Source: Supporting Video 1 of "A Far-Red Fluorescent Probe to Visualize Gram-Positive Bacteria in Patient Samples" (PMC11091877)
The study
The authors make Van-JF669, the antibiotic vancomycin joined to the far-red dye JF669, and test it as a stain for Gram-positive bacteria in cultures, infected human cells and patient tissue. Vancomycin binds D-Ala-D-Ala in lipid II and in the peptidoglycan of the bacterial cell wall.

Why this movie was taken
It tests the probe on live Staphylococcus aureus. The bacteria are in 130 nM Van-JF669 mixed with 170 nM unlabelled vancomycin, a mixture meant to favour heterodimers that bind the wall of live cells more strongly. The staining is no-wash. It is a single-panel movie of 30 frames, with magenta and yellow signals on a dark background. The main text does not say what each colour reports, so it is unsure which is Van-JF669 and what the other is. The strain, frame interval and scale are not given either. The author contributions mention microfluidics, possibly used here.

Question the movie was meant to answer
How do live S. aureus behave in the presence of the probe mixture, and where and how strongly are they labelled over time?

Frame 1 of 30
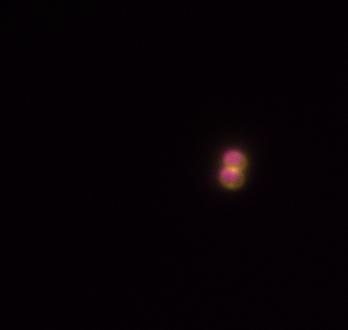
Two Staphylococcus aureus cells sit joined as a pair, most likely sisters late in division or just after it. Each coccus is enclosed by a thick peptidoglycan wall, and known work shows that it divides by building a septum across its middle from lipid II, then splitting that cross-wall so each daughter takes half as a new face. Vancomycin caps the D-Ala-D-Ala ends of lipid II and of uncrosslinked wall peptides. It therefore tends to collect where wall is being made, and at sufficient dose it blocks the crosslinking that growth needs. The experiment asks where the probe mixture binds on living cells, and whether they keep growing and dividing in it.

At this first frame the pair is already labelled. One signal fills both cell bodies, as a cytoplasmic marker would; the other follows the cell edges and is strongest at the junction between the sisters. That second pattern fits Van-JF669 on the wall and septum, so it is probably the probe, though the source does not confirm this. Two abutting walls would also brighten the junction without new synthesis. The edge signal is lopsided, perhaps because the channels are slightly offset. The surrounding medium is dark, so unbound probe adds little signal, as no-wash staining requires. A single frame cannot show growth.

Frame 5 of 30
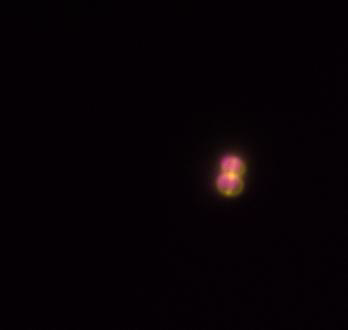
The two sisters seem to be in their next round of division while still attached. Staphylococcus aureus is known to place each division plane perpendicular to the one before (PMC7427965), so a new cross-wall should run at right angles to the face the sisters share. By this frame the upper cell has gained a faint stripe along the pair's axis. In the lower cell a weaker line points from the junction toward a spot at the far pole. That spot was already present in the first frame and has sharpened since, so the lower cell may have started its ring before the movie began. A ring of new wall seen edge-on would look like this, with vancomycin binding the lipid II and uncrosslinked peptides concentrated there. The stripes are still too faint to be sure.

The edge signal, probably Van-JF669, also strengthens fairly steadily, most of all at the junction, which fits continued binding, though sharper focus could contribute. Both cells look slightly larger, roughly a tenth wider by the steepest part of their edges, which suggests they are growing. Neither sister has visibly split, and the shared junction remains intact.

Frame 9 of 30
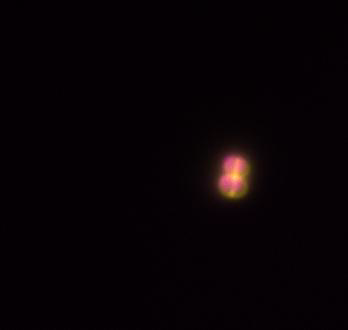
Both sisters now appear to be building their next cross-walls and growing as they do so, which strengthens the earlier, tentative reading. The stripe in the upper cell has brightened and now runs from the shared junction to its far side. A fainter line in the lower cell now nearly joins the junction to the polar spot. Both lie along the pair's axis, at right angles to the old division plane, as expected for successive S. aureus septa. Their similar timing fits sisters born together.

Underneath, the division machinery is probably delivering lipid II to midcell, giving the vancomycin probe fresh D-Ala-D-Ala ends to bind. An edge-on view cannot distinguish an open ring from a closed septum. Continued probe accumulation may add to the brightening.

The total dose, about 0.43 µg/mL in vancomycin equivalents, is below the inhibitory concentration of many strains, so continued wall synthesis is plausible. The pair's outline supports it: measured relative to its own brightness, its projected area has grown by about a fifth since the first frame, and both cells have widened across their stripes. Neither sister has split yet.

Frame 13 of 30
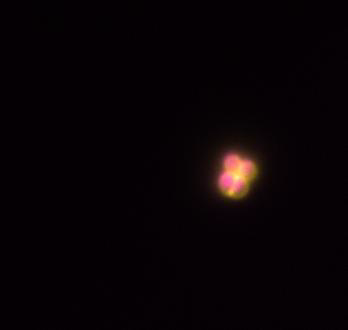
The upper sister has divided, confirming that its stripe was a real septum. The cell kept a single rounded outline while the stripe brightened, then became two lobes within one frame step and barely moved afterward. In S. aureus, known work shows that autolysins weaken the outer wall around a finished septum until turgor stress cracks it, and daughters pop apart within milliseconds. The abrupt step here fits that, though the frame interval is unknown. Both daughters keep their cell-body signal, so the septum had probably closed before the split, with no sign of lysis.

The daughters open like a hinge, with a notch on the outer side, and stay joined near the old junction, where the edge signal remains strongest. Each probably takes half the labelled septum as new surface.

The lower sister lags: its cross-wall now divides two cell bodies more clearly and its polar spot has brightened, but its outline is unsplit. At this dose, the probe mixture has not prevented division.

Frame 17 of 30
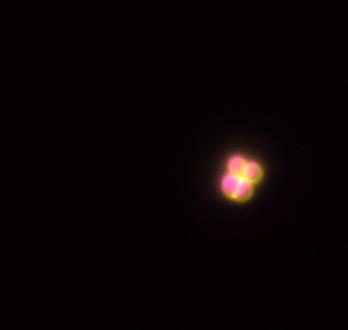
The upper daughters are settling after their split and continuing to grow slowly, while the lower sister still holds together. The upper pair stays two rounded lobes joined near the old junction, with no rejoining and no loss of cell-body signal, which in fact rises in every compartment. The outer-side daughter becomes more distinct from the lower sister as the groove between them deepens, perhaps because the new face rounds out under turgor.

The band between the daughters brightens gradually. Splitting exposes the former septal faces to the medium, so Van-JF669 may now reach wall it previously accessed poorly, although focus could contribute.

The lower sister's cross-wall brightens toward the junction and its polar spot persists, yet its outline remains rounded. Its septum may be unfinished, or finished and awaiting autolysin cleavage. The cluster's projected area has increased by about 8% over these four frames, so the cells appear to keep enlarging in the probe mixture. Neither upper daughter shows a clear new septum. The first split mostly completed a wall already under way, so a fresh septum would be the stronger test of a full cycle.

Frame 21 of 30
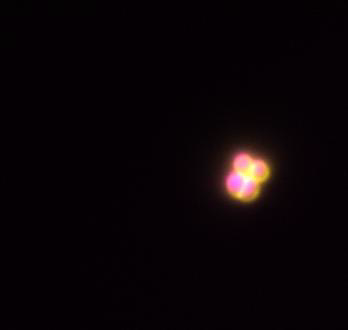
The cluster keeps growing and brightening, while the lower sister still has not split. The edge signal, probably Van-JF669, rises along the band between the upper daughters and at the central junction, and it now forms a fuller rim around both daughters. This fits continued binding to exposed former septal wall plus new wall made as the cells grow. The cell-body signal rises at least as fast over these frames, however, so part of the gain may come from something both signals share, such as focus.

Enlargement is small per step but consistent: the cluster's projected area is about 5% larger than four frames ago, with both the upper pair and the lower sister longer. Neither daughter shows a clear new septum.

The lower sister's cross-wall now runs more continuously from the junction to the polar spot, so its septum is probably near completion or complete, yet its outline stays rounded. Its widening across that wall fits a cell past septum closure, since S. aureus is known to elongate further between finishing its septum and splitting (PMC4557339). Cleavage may simply be running late. Vancomycin is known to inhibit the autolysin Atl (PMC12607732), but the upper cell's split shows that any such block is not complete here. No cell body loses its signal, so there is still no sign of lysis.

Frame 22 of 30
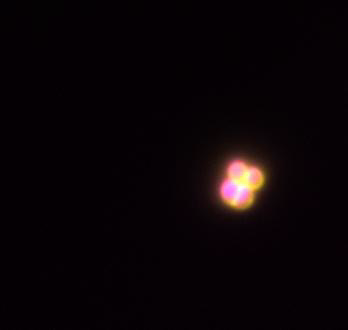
The cluster did not visibly change its biology over this single step. All four cell bodies moved together and kept the same spacing and angles, so this is a shift of the whole group, from stage drift or the cells slipping in the medium. With no other cells in view, the two cannot be told apart, and S. aureus has no flagella to swim with. If the cells themselves slipped, the intact arrangement would suggest that remaining wall links hold the sisters and daughters together, but drift would test nothing.

The lower sister keeps its cross-wall and rounded outline, so its septum remains uncleaved. The upper daughters stay hinged beside the junction, where the edge signal, probably Van-JF669, is still strongest, and neither shows a clear new septum. The labelling pattern moves with the cells, as expected for probe bound to wall, and every cell body keeps its signal.

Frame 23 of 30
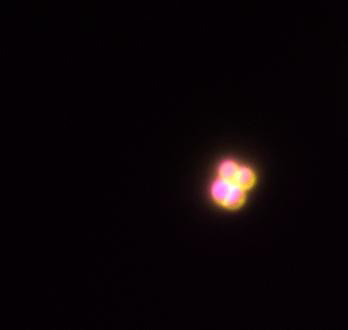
The cluster again shows no visible biological change over this step. All four cell bodies shift together once more without changing their spacing or angles, so this still cannot be told apart from stage drift and says nothing certain about how firmly the cells are attached.

The lower sister still keeps a single rounded outline around its labelled cross-wall, with no notch at the polar spot where that wall meets the cell surface. A split would be expected to appear within one step, as it did in the upper cell, so its outer wall has probably not yet been cut through by autolysins. Whether it is simply late or slowed by bound vancomycin remains open. The upper daughters stay hinged and show no new septum. The edge signal, probably Van-JF669, holds its pattern and is strongest at the junction, and no cell body loses its signal, so nothing suggests lysis.

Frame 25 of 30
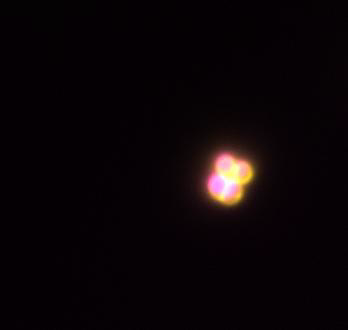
The cells continue to brighten and enlarge slightly with no new split. Over these two steps the edge signal, probably Van-JF669, rises by about a tenth in the upper daughters' rims, in the band between them and around the lower sister. The cell-body signal rises by almost as much, so the gain is not specific to wall. Some edge signal over the cell bodies is also expected without probe entering the cytoplasm: vancomycin normally stays outside the membrane, and wall above and below each coccus projects onto its interior. Much of the edge gain arrives in the last step, so a small focus change could add to it, and the central junction is too bright for further binding there to be measured.

In the half of the lower sister that faces the outer-side daughter, a brighter spot has formed on the outer rim, opposite the middle of the cross-wall. It could mark the start of a new ring of wall at right angles to that cross-wall, but a local thickening or uneven binding would look the same, and no stripe crosses this half yet.

The lower sister's outline remains unsplit. The upper daughters stay hinged and show no clear new septum. All four cell bodies keep their signal and arrangement as the cluster shifts together, so there is no evidence of lysis.

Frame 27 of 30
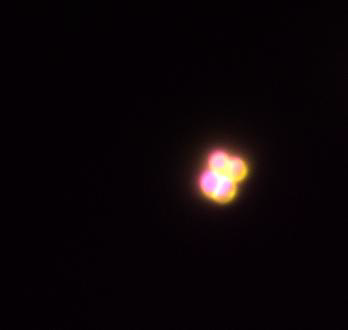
The lower sister still holds together although its cross-wall, brightened by the signal that is probably Van-JF669, is now a nearly continuous bar from the junction to the polar spot. This strengthens the reading of a complete or nearly complete septum. The bar gains no more in proportion than the cell halves beside it, so the rise does not show preferential binding there. If it is probe binding, molecules may reach the unsplit wall by diffusing inward through porous peptidoglycan, but a focus change could brighten both.

The cell's outline shows no clear notch, 15 frames after its sister split. That lag is compatible with bound vancomycin slowing autolysins, but one cell cannot separate this from ordinary variation. The cell has not stalled, because it keeps widening across the cross-wall.

The spot on the outer rim of the half facing the outer-side daughter persists, so it is not a one-frame flicker. A very faint link now runs inward from it toward the cross-wall. This half may be starting its own septum before it has separated from its sister half, though the link is barely above its surroundings.

Neither upper daughter shows a clear new septum. The cell bodies stay filled, and the cluster shifts as a unit.

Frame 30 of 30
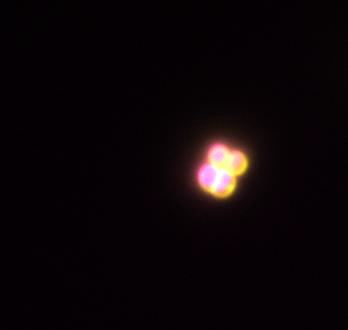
The lower sister ends the movie still unsplit, but it has kept growing and one of its halves is probably beginning another septum. The spot on the outer rim of the half facing the outer-side daughter is now strong. A faint bridge runs from it to the middle of the cross-wall, dividing that half's interior into two darker compartments. Spot and bridge lie at about a right angle to the cross-wall, where the next S. aureus division plane is expected. A weaker spot has appeared on the rim of the other half, roughly opposite. Uneven wall labelling could imitate this, so the reading remains a probable one.

The cross-wall itself has not broadened, and its signal, probably Van-JF669, is near the display ceiling, so there is no sign that its two layers are separating. No notch has formed at the polar spot, so autolysins have probably not opened the outer wall there. The cell is about half as wide again across this wall as it was at the start.

The upper daughters remain hinged, with brighter rims and no clear septum. Across the movie the bacteria accumulated label most strongly at junctions and septa, one cell divided, and the cluster's projected area nearly doubled without visible lysis. Growth therefore continued in the probe mixture, although no cell began and completed a whole division cycle in view.

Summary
Staphylococcus aureus is known to divide by building a peptidoglycan septum, which autolysins then help split so each daughter gains a new face. Vancomycin binds D-Ala-D-Ala in this material, so the edge and septal signal is probably Van-JF669, while the signal filling the cell bodies is probably a separate cell marker. At frame 1, two attached sisters were already labelled, most strongly at their junction, and the lower one had a spot at its far pole. By frames 5 to 9, both showed stripes at right angles to that junction, consistent with their next septa. The upper sister split abruptly between frames 11 and 12, and its daughters opened like a hinge and stayed attached. The lower sister's cross-wall kept brightening, yet its outline never split. The cells grew throughout: measured relative to its own brightness, the group's projected area nearly doubled, and the lower sister became about half as wide again across its septum. From about frame 25 a rim spot stood out on one half of the lower sister, and by frame 30 a faint bridge joined it to the cross-wall, probably the start of another septum. No clear new septum formed in the upper daughters, and no cell visibly lysed. Real times are unknown because the frame interval is not given.

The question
The movie answers it partly. Live S. aureus is labelled from frame 1, most strongly at the junction between sisters and along septa, and more weakly around the outer wall, against dark medium, as no-wash staining needs. The cells keep growing in the mixture, one finishes dividing, and another probably begins a further septum. No whole cycle is begun and completed in view, so slowed growth cannot be excluded. Total edge signal rises about fivefold, but so does the cell-body signal, and area accounts for roughly twofold of each. The rise is therefore not a clean measure of probe binding: focus or acquisition could contribute to both. Unconfirmed signal identities and saturated junctions limit measurement further. Without a probe-only comparison, the movie cannot show that heterodimers improve binding. Only one cluster is seen.

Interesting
First, the sisters build septa at similar times, but one splits at frame 12 and the other is still whole 18 frames later while continuing to grow. S. aureus is known to elongate between finishing its septum and splitting (PMC4557339), and vancomycin is known to inhibit the autolysin Atl (PMC12607732). The delay is clear, but its cause is uncertain. Measuring septum-to-split times in many sister pairs with and without probe, and in atl mutants, would test this.

Second, the unsplit cell may start its next septum before splitting, with a rim spot and bridge perpendicular to the existing cross-wall. This would mean that the division cycle runs on when separation is late. I am moderately sure. A longer movie, with a septal protein such as FtsZ labelled, would settle it.

Third, the cell-body signal becomes stronger in the lower sister, especially its half away from the outer-side daughter, than in the upper daughters. This could reflect different marker content, depth, channel offset or signal overlap. My confidence is low. Separate unsaturated channels, z-stacks and single-label controls would test it.

